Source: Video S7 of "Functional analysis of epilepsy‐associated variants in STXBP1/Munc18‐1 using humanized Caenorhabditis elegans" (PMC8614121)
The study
The authors made an unc-18 null C. elegans strain by CRISPR/Cas9, put human STXBP1 (Munc18-1) into it, either wild-type or with one of eight epilepsy-associated missense changes, and compared the strains in behavioural, electrophysiological and biochemical tests.

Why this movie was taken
It belongs to the acute drug test of seizure-like activity. Humanized worms carrying the P335L variant were exposed to the proconvulsant pentylenetetrazol (PTZ, 7 mg/mL in Dent solution) for 15 min; head-bobbing movements were then scored over 30 s. It is a single transmitted-light view of several worms, with no fluorescence shown. The strains also carry a GFP selection marker, not visible here. No clock, scale bar or frame interval is given. Unsure: the file has no caption; strain and treatment are inferred from file order. The worms lie on a textured surface, so an untreated crawling movie of another strain cannot be excluded.

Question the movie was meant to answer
How do the heads and bodies of these worms move after PTZ, and is there any repetitive head movement?

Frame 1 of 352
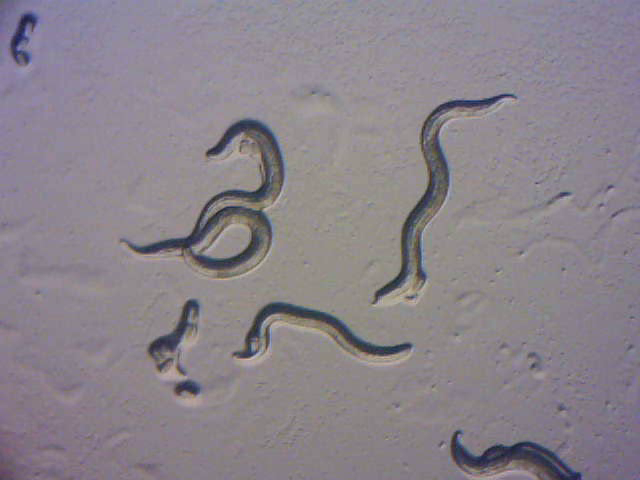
These are *C. elegans* whose neurons are thought to depend on human STXBP1 in place of their own UNC-18. STXBP1 binds syntaxin and helps the SNARE proteins assemble so that synaptic vesicles can fuse; worms without UNC-18 are almost paralysed. During normal crawling, acetylcholine from motor neurons contracts body-wall muscle on one side, while GABA from D-type neurons relaxes the opposite side, sending alternating dorsal and ventral bends along the body. The head has finer control: GABAergic RME neurons limit its swings, largely through metabotropic GABA-B rather than GABA-A receptors (PMC4854516).

If the inferred labels are right, P335L may alter vesicle release, and PTZ, a GABA-A blocker in mammals, adds a convulsive challenge. In earlier work PTZ did not convulse wild-type worms but did convulse mutants lacking the GABA-A receptor UNC-49, so it probably has other targets too; a head bob there meant extension and retraction of the pharyngeal region along the body axis (PMC6200019). That assay held single adults in liquid drops, whereas several worms share a surface here, so the PTZ label is doubtful.

The body-wall muscles hold varied bends: one long worm keeps a shallow S-wave, a neighbour is sharply hooked near one end, and the central animal or overlapping pair is deeply looped. Smaller worms, probably larvae, are tightly curled. No body looks flaccid or uniformly shortened, but similar postures occur in ordinary crawling and turning, so this single frame cannot reveal bobbing, paralysis or a drug effect.

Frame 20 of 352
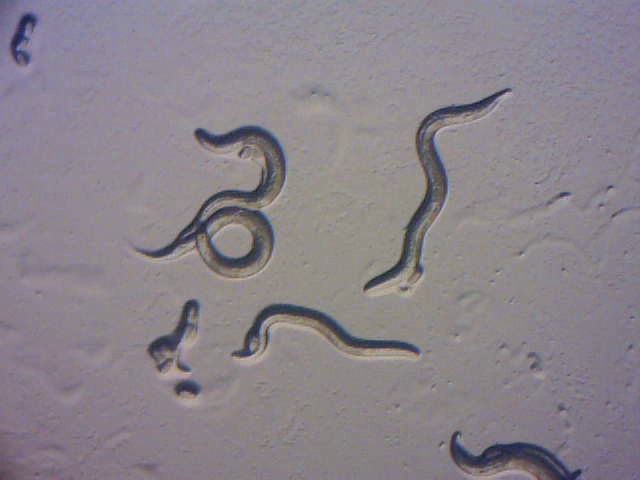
The head muscles are active while most of the body behind them stays nearly in place, so these worms are moving their heads without crawling. The long worm's blunt end, probably its head, swings to one side, returns, then swings out again, while its midbody waves barely travel. That is the only repeated reversal so far. The neighbour with the hooked tail mainly unbends its head in one direction, and the upper head of the central tangle swings outward and then holds. In that tangle the loop rounds up as one end curls toward the crossing, so the muscle at that end is not paralysed, whichever end it is.

Head motor neurons can bend the head independently of the body, and ordinary foraging uses this too. The bobs scored in earlier PTZ work were extensions and retractions along the body axis (PMC6200019); these are sideways bends, so one alternating sequence does not establish convulsive bobbing. Among the small bodies, a thin process, probably part of a larva, changes its bend slightly, while the others stay still.

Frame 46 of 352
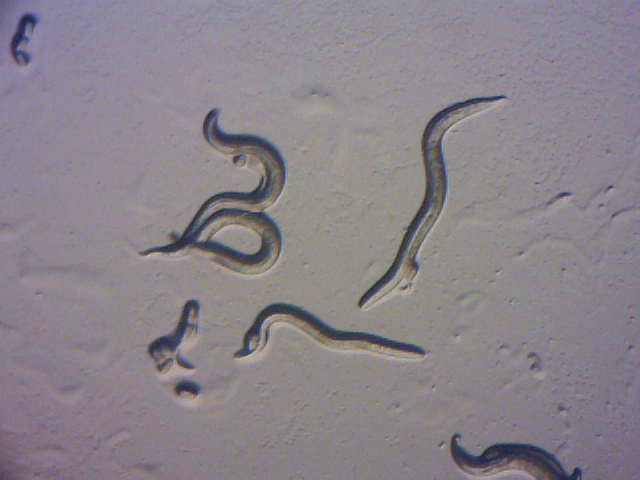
The looped animal in the central tangle is now the most active. Its body-wall muscles relax and tighten the coil in turn: the loop opens early, pushing its free end past the crossing point, closes again, then reopens by the end. The tangle reads best as two worms with their tails side by side, the coiling end being the second worm's head, so this is anterior movement.

The other heads behave differently. The upper head in the tangle holds still for most of the interval, then swings abruptly outward. The long worm's front straightens overall, but its head still makes a small swing to one side and back on the way. The hooked neighbour makes small tip bends, and none of the worms crawls away. Head and neck motor circuits therefore still drive contraction and release without a propulsive body wave. Weak transmitter release could favour this, but poor coordination or ordinary foraging could too. The slow, unsynchronized bends are not clear convulsive bobbing.

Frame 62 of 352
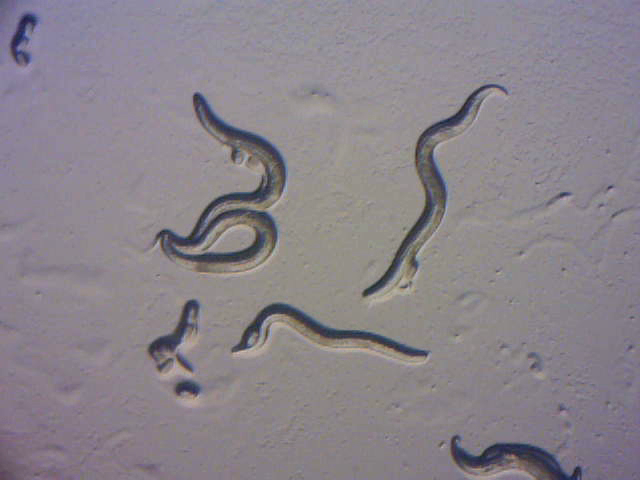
The long worm has now brought its posterior motor circuit into play. After a small head swing out and back, its tail curls, the bend next to it deepens, and the head draws in slightly. This tail-first order suggests the start of a reversal, which in *C. elegans* is normally driven by A-type cholinergic motor neurons. The tail tip has barely moved backward, however, so it could be only a local posture change.

Its posterior muscles form opposing bends without obvious shortening. That says little about GABA: worms lacking GABA transmission shrink mainly after harsh touch, and they still alternate their muscles during slow crawling in either direction (PMC7986531). A slow bend like this could therefore form with inhibition intact or reduced.

In the tangle, the upper worm's head unbends in one direction, fast at first and then slowly. The coiled worm's probable head pushes outward, hooks over the tails and holds. The hooked neighbour's head makes only a small bend. These are single, sustained turns rather than repetitive bobs.

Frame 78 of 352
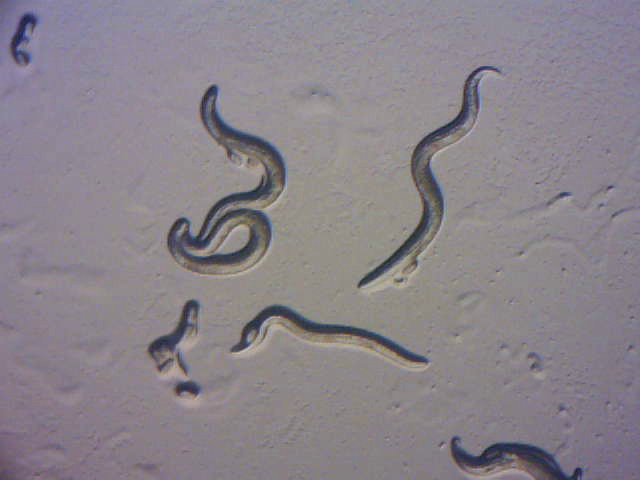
The long worm has now truly backed up, confirming the reversal suggested in the last note. Its tail moves backward, quickly at first and then slowly, while its bends shift headward. A-type cholinergic motor neurons, probably driven by AVA interneurons, would produce this wave. The displacement is only a small fraction of body length, so its neurons and muscles can generate coordinated backward bends but sustain little propulsion so far. Weak transmitter release or poor grip on the surface could explain that. The body again shows no clear whole-body shortening.

Its head first draws back and hooks sideways, then straightens and pushes out again as backing slows. In wild-type worms, tyramine normally suppresses head swings during reversals, but one hook cannot show that this control has failed.

The coiled worm pulls its head end in and turns it upward beside the tails, tightening the coil. The tangle's upper head and the hooked neighbour's head mainly bend one way, so repetitive bobbing is still not evident.

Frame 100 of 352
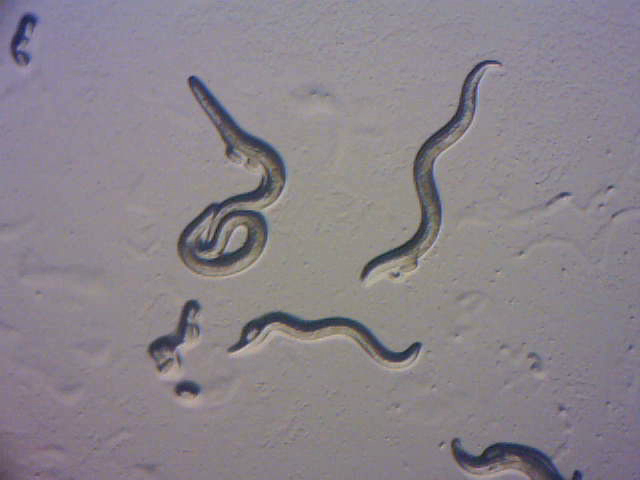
The hooked neighbour now recruits its midbody and neck as well as its head. A shallow bend builds in its formerly straight body while its head turns steadily the opposite way, ending in a hook. Its motor neurons can therefore still contract opposite sides at neighbouring positions, but the tail hook barely changes and the worm hardly moves. Motor activity may not be reaching the tail, or may be too weak to generate thrust. Either could follow from reduced transmitter release, although an ordinary pause with local bending looks similar.

The long worm's reversal has nearly stalled, with its tail only creeping backward, yet its head keeps working. The tip bends to one side and back, then does so again farther, each stroke about 30 to 50 degrees. Head muscle is therefore switching sides repeatedly without body propulsion. The strokes are sideways and unequal, so they fit foraging better than axial bobs.

In the tangle, the upper worm's head straightens and swings outward early, then holds. The coiled worm slides its head over the tails and along its partner, closing the loop, probably guided partly by contact.

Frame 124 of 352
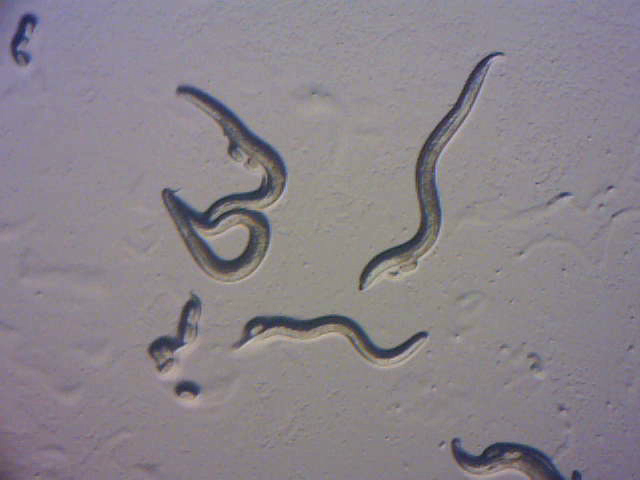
The coiled worm straightens its front while keeping its hairpin loop, so it can end a deep bend in the neck without undoing the one behind. Its head pushes quickly past the crossing, slows, then swings outward. Relaxing the tightly bent side probably combines with contraction opposite, though elastic recoil could contribute, and slow bends like this do not require cross-inhibition (PMC7986531).

Two heads make return strokes. The long worm straightens its tip and bends it to one side, brings it sharply back, partly straightens, then bends it the second way again. The upper worm swings outward, partly returns and swings farther out. These alternations strengthen the case for repetitive head movement, but their few, unequal strokes also fit foraging and do not make a regular bobbing rhythm. The hooked neighbour mostly unbends its head in one direction.

The long worm also uncurls its tail without starting another backward wave. One small body extends a pointed tip, supporting its reading as a living larva.

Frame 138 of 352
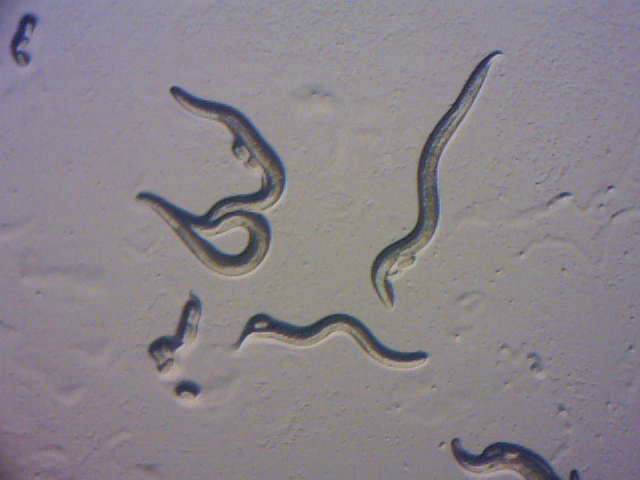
All four adults in full view are turning their heads together, but each head does something different, which fits separate head circuits rather than a shared rhythm. The long worm contracts one side of its head and neck into a deep hook; midway the tip gives back a little of the bend, then flicks farther in. RME neurons normally limit such bends by releasing GABA, but mostly through GABA-B receptors (PMC4854516), which PTZ is not expected to block. An ordinary turn is the simpler reading.

The upper tangle worm makes the clearest return stroke: its head swings slowly one way, then the tip bends back while the neck bend deepens. The coiled worm pushes its head outward in two steps with a pause between, while its hairpin loop persists. The hooked neighbour unbends its head in one direction and deepens its midbody bend.

None travels clearly, so local bending is still not becoming propulsion, and regular bobbing remains unproven.

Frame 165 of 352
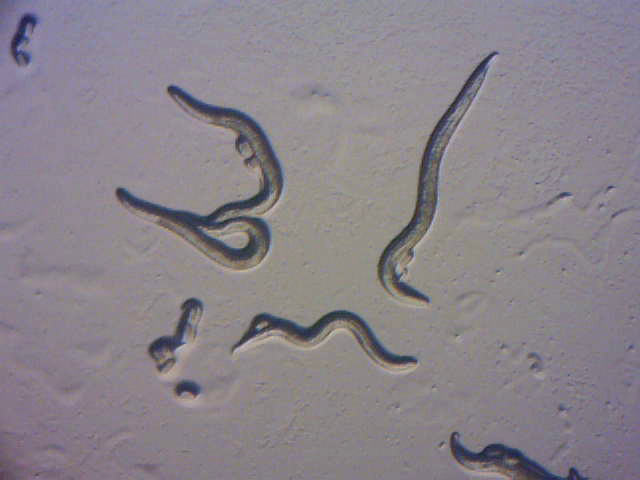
Two heads now reverse direction in the same interval. The long worm straightens its hooked head, curls it in again, straightens once more and then curls in farther, making two outward and two inward strokes. Dorsal and ventral head muscles probably contract in turn, so cholinergic head motor neurons can still switch sides. Meanwhile the neck bend behind the head moves slowly tailward along the body, the sign of a weak forward wave. Head swings riding on a slow wave fit foraging and crawling, and the strokes are unequal. The tangle's upper worm bends its head toward its partner, then returns only once, out of step with the long worm, so separate head circuits remain likely.

The coiled worm flicks its tip to one side, then straightens and advances its head as its loop narrows. Its front body is therefore moving forward without its tail following: some thrust, but not a full travelling wave. The hooked neighbour draws its head in slightly while its tail hook opens, perhaps a weak reversal.

The small body curls its extended tip back, strengthening the case for a living larva.

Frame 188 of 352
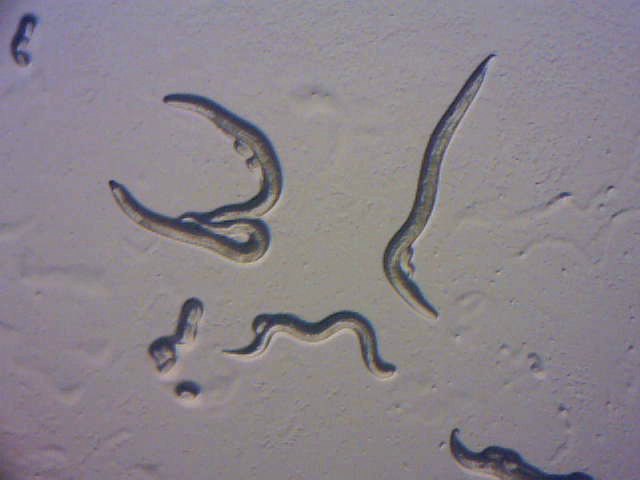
The long worm's head muscles again alternate more than once: its head swings out quickly, returns, swings out more slowly with the tip bending farther, then partly returns. Cholinergic head motor neurons are probably switching sides repeatedly. Behind the head, the deep neck bend keeps sliding tailward and the body edges slightly forward, so these swings accompany a slow forward wave rather than replacing it. With uneven strokes as well, exploratory movement explains them without needing a drug effect.

The hooked neighbour supports the weak reversal suggested last time: its tail hook opens and its tip extends backward while the head draws in and the midbody bends shift headward and deepen. The head retreats farther than the tail advances, so the deepening bends take up much of the movement rather than pushing the worm away.

The coiled worm bends its head down, pushes it out, then curls it up, while its body slides off the paired tails, supporting the two-worm reading. The upper worm's neck reverses its bend into one smooth arc. These single turns remain out of step with the long worm's strokes.

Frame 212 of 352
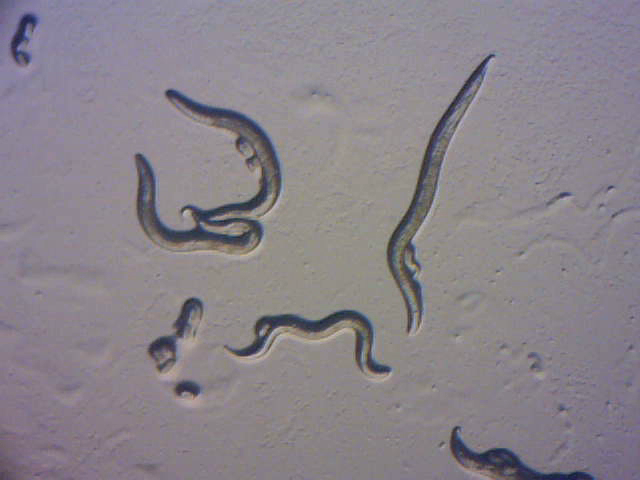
The coiled worm now passes a bend backward from its head, the first stage of a forward crawling wave. Muscles on one side slowly curl its head and neck inward; then the head swings quickly back out, leaving the bend farther down the body. Its motor neurons have probably contracted the opposite head side while the older bend moves tailward by proprioceptive coupling, as in other *C. elegans*. The hairpin behind it persists, however, so the wave does not yet propel the whole animal. Its body shifts off its partner's tail tip, which now lies exposed as a small hook.

The long worm's head swings inward, returns, then swings inward again, extending its alternation into another interval. The strokes are small while its tail stays put. This strengthens the evidence for repetitive head movement, though not for a drug cause.

The upper worm holds its head almost steady, then swings it outward late, reversing the neck bend and giving it an S-shape. The hooked neighbour only bends its head a little more, so last interval's weak reversal has stalled.

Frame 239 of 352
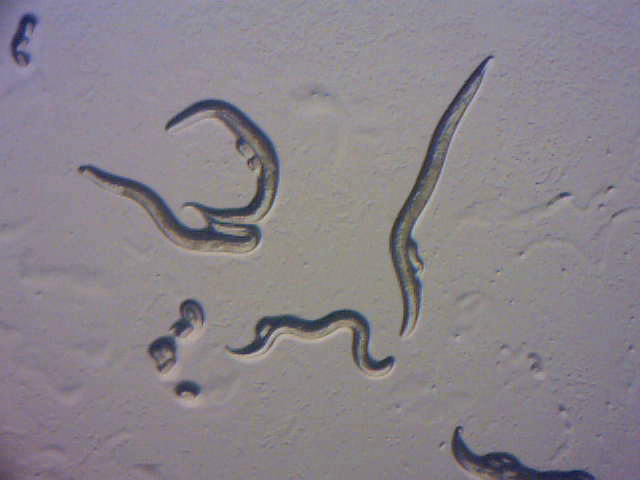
The coiled worm carries last interval's bend farther tailward while its head swings steadily outward and advances, leaving an S-shaped front. Contraction is therefore passing from neck to midbody in order, as B-type cholinergic motor neurons do in forward crawling. Its hairpin only narrows and the rear barely follows, so thrust still fades before the tail, whether from weak transmitter release, drag or contact with its partner.

The upper worm first swings its head outward; then its tip bends the opposite way, and the neck follows until the front forms a deep inward arc. This tip-first switch implies that its head muscles trade sides smoothly.

The long worm's head swings outward, then returns past its starting line, extending its alternation. The strokes remain unhurried, closer to foraging than a convulsion, though mild PTZ disinhibition could still be involved. The hooked neighbour slowly deepens its head curl without crawling.

One small body draws in its extended end and coils, further supporting a living larva.

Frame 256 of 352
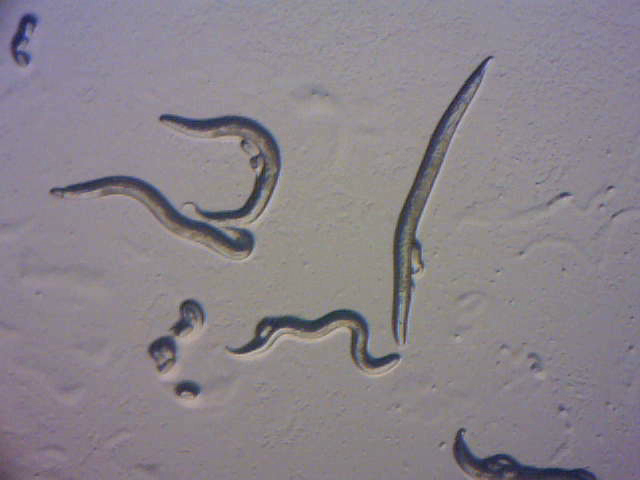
The coiled worm is now crawling forward with its whole body, so the bend it has been passing backward finally generates thrust. Its head advances steadily while the rear hairpin shrinks, slowly at first and then faster, drawing its own tail along its partner's body. The earlier fading thrust was therefore a delay, not a block at the tail: B-type motor neurons can probably drive a productive wave once posterior muscle joins in. Its head tip bends down and makes one slight upward turn on the way, as in ordinary exploratory crawling.

The upper worm's tip reverses first, then its neck follows, turning the deep inward arc into an S-shaped front. The long worm's head makes one swing and return, then straightens and pushes slightly forward, while its old neck bend, now more than a third of the way back, flattens. The hooked neighbour mainly opens its head curl, late, so the two noses end almost touching.

These smooth, unsynchronized turns favour foraging or locomotion over convulsive bobbing, without excluding a mild PTZ effect.

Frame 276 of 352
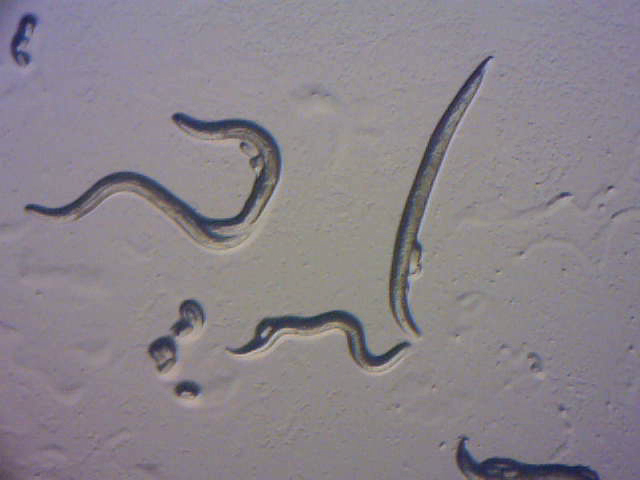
The coiled worm keeps crawling: its hairpin opens quickly at first, and then its whole body glides slowly forward as one smooth wave. Its head tip meanwhile dips, levels, dips again and lifts. These small reversals ride on continued advance, so the head motor circuit can switch sides without stopping the B-type-driven wave. That fits exploratory crawling better than convulsive bobbing. Its rear lies along its partner's body, so renewed posterior bending explains the thrust better than reduced drag.

The upper worm turns its head tip outward in one direction and draws it back slightly, deepening the front bend. The long worm and the hooked neighbour stay almost nose to nose. The long worm's head remains nearly straight, then bends sideways past the neighbour's nose without returning. The neighbour curls its head up beside it, then begins to extend again, while its tail stays put. Touch could be guiding both heads, though contact itself is not resolved. The neighbour's local bending still produces no travel, so impaired locomotion differs among animals, whether from variant, drug or behavioural state.

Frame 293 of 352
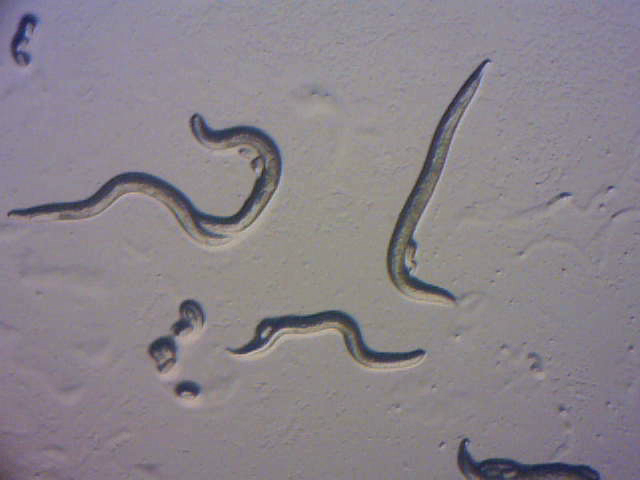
The long worm and the hooked neighbour turn their heads apart, quickly at first and then slowly, after their noses had almost met. In other *C. elegans*, touch to the side of the nose evokes head withdrawal through OLQ and IL1 sensory neurons (PMC4281349), so this may be mutual avoidance, though actual contact is not visible. The long worm carries its sideways turn on in the same direction until the neck is deeply bent, and its tip curves slightly back late. This is one continued turn, possibly triggered by touch, rather than another stroke of its alternation. Neither animal follows with a clear reversal: the neighbour's tail stays in place, and the long worm's shifts slightly headward.

The coiled worm lifts its head tip, then swings it down and extends it while its midbody crest slips only a little tailward. The head gains more ground than the crest loses, so slow crawling probably continues. The upper worm gradually hooks its head in one direction. Regular convulsive bobbing remains absent.

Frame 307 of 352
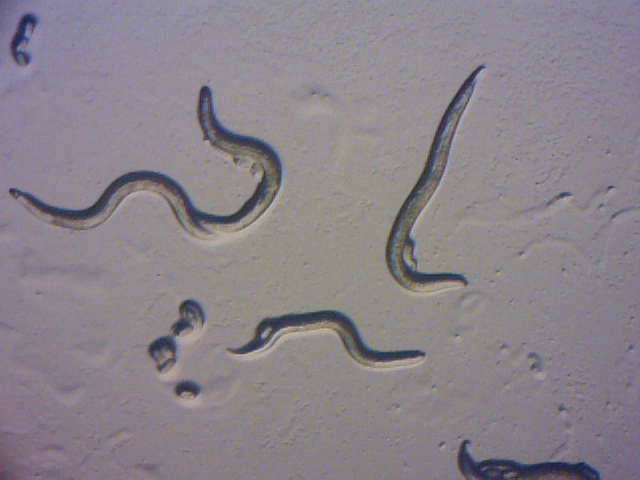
The coiled worm starts a new crawling bend but gains little ground from it. Its head dips briefly, then lifts more quickly and in a wider sweep, leaving a deep trough in the neck. Head muscle has switched sides, while the crest behind sharpens and shifts slightly tailward. Its nose ends almost no farther forward, so wave production continues while thrust fades. The slow advance I inferred last time has nearly stalled, perhaps because the bend slips against the surface.

The upper worm opens its hooked head quickly, holds it outward, then bends back as the neck curves. The long worm curls its tip inward, pauses, then straightens and extends it, adding another slow alternation. Its tail creeps slightly headward, hinting at weak forward movement. The hooked neighbour stays almost still, so any touch-evoked withdrawal was not sustained.

Pauses and unequal timing still favour exploratory head turns over rhythmic convulsions, without excluding mild disinhibition by PTZ.

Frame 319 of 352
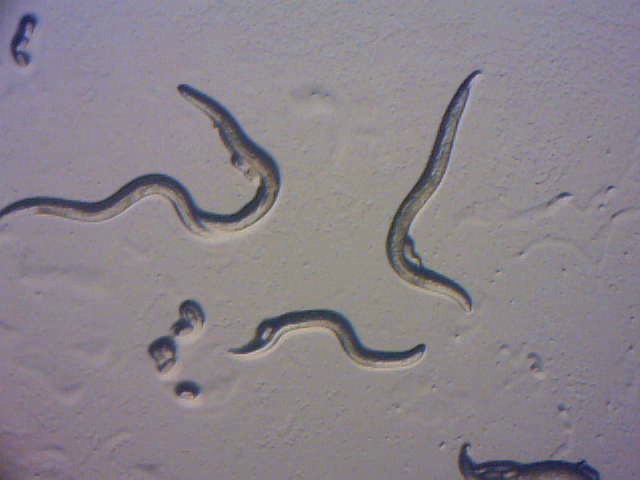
The coiled worm continues its forward wave, but part of that movement slips rather than carrying the body ahead. Its head tip bends down and reaches past the field edge as the neck trough flattens, while that trough and the crest behind shift slightly tailward on the surface. B-type motor neurons are probably still passing contraction backward. Unbending explains much of the head's reach, so this only partly reverses last interval's stall.

The long worm's tip bends toward the hooked neighbour, straightens midway, then bends there again and farther. Its head muscles have switched sides once more, quickly but with unequal strokes, while its tail again creeps slightly headward. The upper worm swings its head outward without returning, quickly then more slowly, unbending its neck into one broad arc.

The hooked neighbour curls its tip up late, leaving its tail in place. Only the long worm adds a repeated reversal, so foraging remains as plausible as mild disinhibition.

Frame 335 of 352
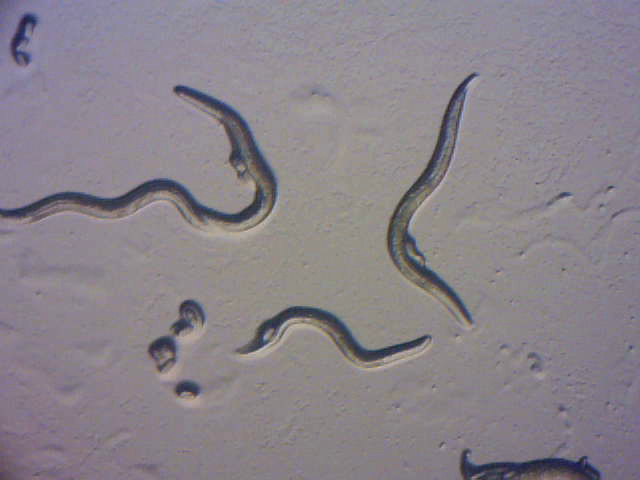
The hooked neighbour has now started a small forward movement, with its tail joining in for the first time since its failed reversal. Its head curls up, then straightens and pushes ahead; the crest behind shifts tailward, and the tail tip is drawn headward only late. This head-to-tail order fits B-type motor neurons passing contraction backward, so this worm's earlier lack of travel was at least partly behavioural state rather than a fixed block.

The coiled worm keeps sending its wave tailward: a new front crest and the trough behind it both shift backward on the surface, quickly and then slowly. Bends that slide back this way imply more slip than thrust.

The long worm's tip bends inward, then straightens and extends, while its tail again creeps headward, consistent with slow forward crawling. The upper worm bends its neck into a smoother arc, its nose nearly fixed. No head bobs regularly, so exploratory movement remains the simpler reading.

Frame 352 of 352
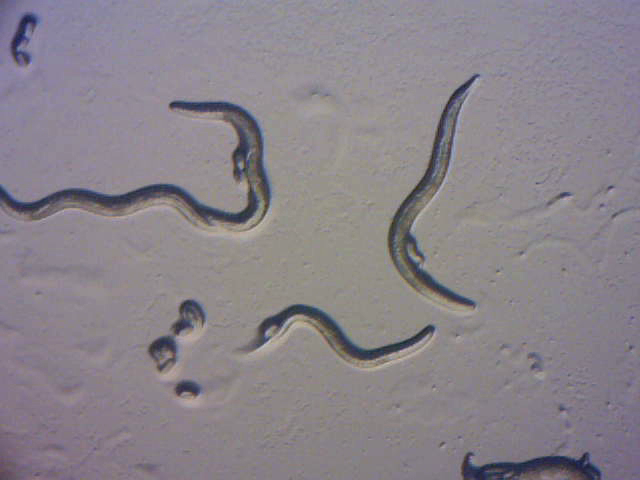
The upper worm ends with its strongest neck contraction of this interval. Its head bends inward slowly, then sweeps quickly as the neck tightens almost to a right angle, and the tip slightly straightens afterward. One-sided head and neck muscle activity, with the opposite side relaxing, would produce this turn. It is one stroke with a small correction, not a train of bobs.

The long worm again switches sides: its head swings outward, returns, then swings outward farther. Its tail no longer creeps headward, so this alternation drives no crawling. The coiled worm lifts its front at the field edge, forming a new trough while its older crest slips slightly tailward, so it keeps making waves with little thrust. The hooked neighbour keeps inching forward, by about 2% of its body length, while its head lifts.

Across the movie, head circuits alternate independently and crawling is weak and intermittent. Repeated head movement is clearest in the long worm, but its strokes are sideways and uneven, as in foraging. Without a control or confirmed treatment, neither PTZ nor P335L can be named as the cause.

